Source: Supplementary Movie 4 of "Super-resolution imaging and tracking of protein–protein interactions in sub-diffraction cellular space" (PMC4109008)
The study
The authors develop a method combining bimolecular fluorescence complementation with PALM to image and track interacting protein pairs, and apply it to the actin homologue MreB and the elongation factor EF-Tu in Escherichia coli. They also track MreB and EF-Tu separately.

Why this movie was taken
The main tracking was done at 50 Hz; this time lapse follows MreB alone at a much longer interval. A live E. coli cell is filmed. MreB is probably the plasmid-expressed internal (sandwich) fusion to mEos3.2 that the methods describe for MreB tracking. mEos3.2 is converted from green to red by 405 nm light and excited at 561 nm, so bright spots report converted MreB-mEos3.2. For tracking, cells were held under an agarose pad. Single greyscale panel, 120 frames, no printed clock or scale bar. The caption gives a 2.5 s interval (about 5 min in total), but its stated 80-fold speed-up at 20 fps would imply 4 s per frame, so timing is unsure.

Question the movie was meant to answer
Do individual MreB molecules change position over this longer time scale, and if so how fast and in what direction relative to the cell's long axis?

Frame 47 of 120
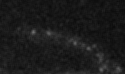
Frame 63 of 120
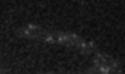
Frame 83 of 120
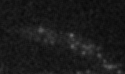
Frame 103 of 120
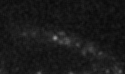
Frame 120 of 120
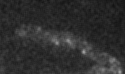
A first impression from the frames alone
One inner-edge MreB site stays occupied for about the last third of the movie. Seen: in the close-ups an MreB spot lies at nearly the same inner-edge place in frames 83, 86, 89, 92, 96, 103, 106, 109, 113, 116 and 120. Its brightness varies, it is not clear in frame 99, and it is brightest at the frame 120 glow. The scatter is roughly 0.1 µm or less if the cell is 1 µm wide. The notes record only frames 117-120 here. Established: converted mEos3.2 usually bleaches or blinks within seconds to tens of seconds, and a filament moving at 8-24 nm/s would cover about 0.7-3.6 µm in 37 intervals. Inference: the site probably holds several MreB molecules that light up in turn, in a stalled filament or a small aggregate of the fusion. At 10-15 nm/s an edge filament would linger through projection for tens of seconds, so about 92-148 s at one place is hard to explain without a stall or repeated recruitment.

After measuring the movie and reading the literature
Some MreB spots stay parked for minutes
In one live bacterium, a spot of the cytoskeletal protein MreB on the inner bend stays in place for about the last third of the movie; it is one of several parked spots in a cell where a few others glide, which fits the pauses already known for this machinery.

MreB filaments normally glide around the circumference of a rod-shaped bacterium, driven by wall-synthesis enzymes. The first reader noticed one inner-edge spot that does not appear to move in the last third of this movie. The cause cannot be tested here: there is one cell, no second colour and no comparable movie.

The spot is real. In frames 81-120 a spot lies within 1.25 px of one point in 82% of frames, the highest in the upper cell in that window. A stricter fit finds it in 27 of 40 frames, and in none of frames 1-60; neighbouring edge points are nearly always empty. It is absent at 99, 110, 111 and 115. Its scatter, about 0.4 px or 40 nm if a pixel is 100 nm (assumed), equals the localisation error, with a slow drift of about 0.6 px. Travel round the edge at 15 nm/s is excluded for one assembly; up to about 5 nm/s is not.

It is not special. Of 27 tracks lasting 13 frames or more, 23 move across the cell at under 5 nm/s and 3 at over 10 nm/s. Long tracks are biased towards slow spots, so this is not the true fraction, but it shows parked and gliding MreB in one cell. Fixed spots occur on both edges and at mid-cell, where circumferential motion would be visible. One mid-cell spot is clearly seen to stay fixed for about 16 frames and then glide; a second does so less securely, because detections are missing as the glide starts.

I infer a paused MreB assembly. The first reader's further claim, several molecules lighting in turn, is unproven: three of four gaps refill near a photoconversion pulse, but the brightness test fails after correction (p=0.20), and single mEos3.2 molecules blink over seconds. A dead aggregate of the plasmid-expressed fusion remains possible, since this particular spot never restarts. Nothing supports a special role for the concave side.

The source paper says only that these molecules move at about 15 nm/s; the MreB figures and supplements opened do not plot this movie. Pausing is known: B. subtilis MreB pauses with a median of 27 s, E. coli PBP2 switches between immobile and moving, and only about a third of E. coli MreB patches in rich medium are directed, though that study saw few pauses within tracks. What is left is one dwell of roughly 100 s, or 160 s on the alternative clock, in one cell carrying a plasmid-borne fusion. A native-level fusion filmed for minutes with PBP2 in a second channel would settle it.

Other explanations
1. Non-functional aggregate of the pET28a-borne fusion: about 0.15. For: plasmid expression, no restart at this site. Against: strict fit empty in frames 1-60; a spot approaches it in frames 76-82. Not excluded.
2. Relay of different moving filaments along one track: about 0.1. For: in a crude simulation at 15 nm/s, 82% occupancy somewhere in the cell arises in 3-25% of runs, so occupancy alone is not decisive. Against: scatter equals localisation error and no in- or outgoing arcs are seen in frames 83-120.
3. Edge projection of one slow filament: about 0.07. Speeds up to about 5 nm/s cannot be excluded; the usual 15 nm/s is.
4. Concave-side anchoring: about 0.03. Fixed sites occur on the convex edge, (60,32) frames 1-39 and (73,36) frames 29-64; on the concave edge, (55,43) frames 1-29; and at mid-cell, (77,44). One cell cannot test a preference.
5. Glow, drift or compression artefact: <0.02.

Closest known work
Nearest: PMC11208587 (passages opened). B. subtilis MreB tracked round the whole circumference for minutes: motile 81% of the time, otherwise paused, median paused state 27 s, subunit lifetime 128 s. Same: pausing and resumption. Differs: species; typical pauses shorter than the roughly 100 s here.
PMC7089770 (passages opened): E. coli PBP2 switches between immobile and moving; immobile-to-moving rates 0.014-0.063 per s, means of about 16-70 s. Same organism and machinery; PBP2, not MreB.
PMC5467245 (passages opened): about one third of E. coli MreB patches in LB are directed; constrained ones nearly double in poor medium and are suggested to be initiating or stalled. Few pauses (<2% of kymograph traces) were seen there, which differs.
PMC7468405 (passages opened): B. subtilis MreB, 20% stop-and-go; static filaments after stress.
PMC7536177 (passages opened): single mEos3.2 blinking over seconds.
What is left as new: one roughly 100 s dwell of MreB at one place in one E. coli cell.

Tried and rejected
Uniqueness of the site: rejected. A 92-frame dwell at (98,55), claimed in my first draft: narrowed, because occupancy is patchy before frame 60, and its centreline position is uncertain: 4.25 px from the local half-max centre, where a neighbouring cell disturbs the profile. Pulse-driven relay: not significant after correction, p=0.20. Edge versus centre: similar duration (14 vs 15 frames) and speed (0.057 vs 0.067 px/frame), but linking favours slow tracks. Occupancy simulation: not decisive. Molecule counting by steps: not attempted, 8-bit scaled video with glow. PMC3964057 unavailable; PMC7719821 gave nothing on static spots.

